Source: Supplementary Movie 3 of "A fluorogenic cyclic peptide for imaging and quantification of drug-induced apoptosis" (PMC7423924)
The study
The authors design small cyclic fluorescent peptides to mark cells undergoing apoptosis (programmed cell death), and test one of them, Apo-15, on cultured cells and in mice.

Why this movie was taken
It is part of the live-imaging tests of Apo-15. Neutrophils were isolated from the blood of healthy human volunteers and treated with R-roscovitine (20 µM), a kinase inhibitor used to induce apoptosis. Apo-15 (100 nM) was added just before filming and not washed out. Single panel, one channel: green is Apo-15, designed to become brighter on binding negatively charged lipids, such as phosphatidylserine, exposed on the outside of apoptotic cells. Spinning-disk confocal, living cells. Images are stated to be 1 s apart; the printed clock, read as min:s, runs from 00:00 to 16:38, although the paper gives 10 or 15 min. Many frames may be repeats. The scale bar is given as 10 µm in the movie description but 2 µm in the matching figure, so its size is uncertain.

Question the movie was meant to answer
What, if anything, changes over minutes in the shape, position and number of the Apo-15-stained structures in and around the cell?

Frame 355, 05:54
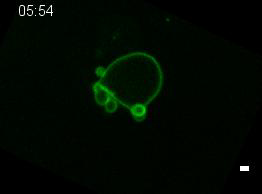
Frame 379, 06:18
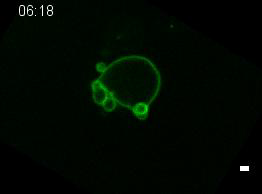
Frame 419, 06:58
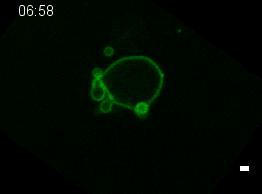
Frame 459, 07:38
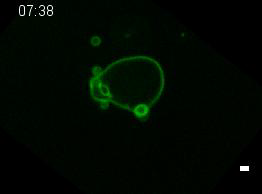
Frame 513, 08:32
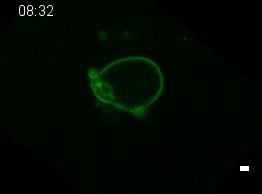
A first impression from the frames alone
An attached vesicle loses its wall and joins the dying cell's outline within seconds. The ring is still sharp at 06:58 to 07:00. By 07:04 the ring and its wall are gone, the cell's underside runs where the vesicle's outer edge had been, and the cross-section rises by about 12%. Other structures stay in focus. Apoptotic blebs and bodies are usually described as being shed, so late return of a vesicle to its cell would run opposite to the expected direction. The movie cannot separate true fusion from widening of a neck that never closed; the second case would mean the vesicle was never an independent body.

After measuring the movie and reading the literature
Attached vesicle merges back into a dying neutrophil
In the one dying human neutrophil filmed, the wall between the cell and a small attached bubble disappears within about two seconds and the bubble's outer wall becomes part of the cell's outline, an event of the kind the source paper already describes as vesicle reintegration.

One limit comes first. A single optical slice with one membrane stain cannot show whether two sealed membranes fused or a narrow neck widened. The tests that could (volume imaging, a lumenal dye, FRAP) cannot be run here. Everything below concerns one neutrophil in one movie.

What is seen: a small stained ring attached to the underside of the dying cell is present in 12 of 12 kept frames from 399 to 421 and absent from 423, one decoded step or 2 s on the clock. Along a line through it, the wall facing the cell collapses while the outer wall persists and moves smoothly inward for 10-30 s until it is the relaxed cell outline. On four parallel lines the outer wall is continuous in all four and the inner wall is lost in three; the fourth grazes the neighbouring large vesicle. The same signature occurs once more in this cell, at frames 289-293, and at 279-281 two neighbouring rings merge with each other. That gives two vesicle-to-cell events and one vesicle-to-vesicle event.

What counts against it: the cell's area rises by about 9% rather than 12%, with half of the gain elsewhere on the outline. Very little of the gain falls within the vesicle disc by this mask, local intensity drifts down, a free body dims at the same time, and a dim body near the site is not tracked without a gap. I therefore keep about 12% for a vesicle that left the plane, and put coalescence in this plane at about 80%. Within that, an opening neck is likelier than fusion, because the vesicle had stayed attached.

The other two movies show BL-2 cells every 30 s and do not test an event lasting seconds.

The source paper already draws the biological conclusion. It reports, in some cases, reintegration of vesicles back into the plasma membrane, citing this movie and Fig. 3g, and speaks of reabsorption of apoptotic bodies. Fig. 3g shows this cell, but its arrow follows another body and the event at 07:00 is not displayed. Supplementary Figs 8 and 9 are static and add nothing on return. Elsewhere, apoptotic blebs of stem cells retract in 64 s on average, so return of blebs to a dying cell is not against all expectation.

The observation is confirmed, the explanation is partly supported, and the finding is in the source paper. What remains new is a timing, a wall trace and a count in one cell; fusion versus neck is untested.

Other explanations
(1) Vesicle left the plane while the cell bulged into its place: about 12%. For: single plane; a free body fades at the same time; half the area gain is elsewhere; box intensity drifts down from 26,252 at 421 to 21,868 at 429. Against: the outer wall is followed without a break from vesicle edge to cell edge on the main line and on 4 of 4 parallel lines, and the cell wall and bright body stay in focus. (2) The dim round body below the cluster after 423 is the same vesicle, shrunken or displaced: about 5%. A separate dim body lies at (94-97,110-113) beside the intact ring at 407-415 and is the likelier source, but at 419-421 it is only a haze, so its continuity is not tracked. (3) Rupture: about 2%; an outer wall remains. (4) Compression, splice or stabilisation artefact: about 1%; the change persists and other structures do not jump. Gradual actomyosin bleb retraction is not favoured, because a partition wall is lost in one step; it is not tested here with an actin marker.

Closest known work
Nearest: PMC7423924 (source, opened): same movie, same phenomenon stated. Left as new: only the timing, the wall-by-wall trace, and the count of events in this cell. PMC6414319 (opened in passages): apoptotic blebs of human embryonic stem cells retract into the cell in 64 s on average (69 cells), against 22 s for dynamic blebs; same direction of return, but different cells and retraction rather than loss of a partition. PMC4490561 (opened in passages): apoptotic bodies of monocytes sheared from beaded protrusions; outward direction, no return in the passages read. PMC10753850 (opened in passages): blebs as a source of extracellular vesicles; no apoptotic return in the passages read. PMC5000693 (abstract only): extracellular vesicles fuse with plasma membranes of target cells; not return to an apoptotic parent.

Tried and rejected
Global focus loss: rejected, wall and bright body steady. Identical frames: none among decoded frames. The reader's 12%: the sustained gain is about 9% and half lies away from the underside. Against my reading or indecisive: gain inside the vesicle disc was only 3 of 134 px, because the thresholded interior excludes the blurred wall and the wall moved inward, so this test did not support coalescence; local box intensity falls after the event; the filled envelope (438, 443, 462, 454, 465, 426, 419 px at 419-431) is roughly kept to 427 and then shrinks, compatible with both coalescence and later movement; one of four parallel lines keeps an inner wall; a free body dims at the same time; the dim body's track breaks at 419-421. The peak list also misses or splits walls in some earlier frames (for example 415), so the ring-contrast score was used alongside. The later folding of the large vesicle into a ring inside the outline (449-501) was looked at and is left open and uncounted.

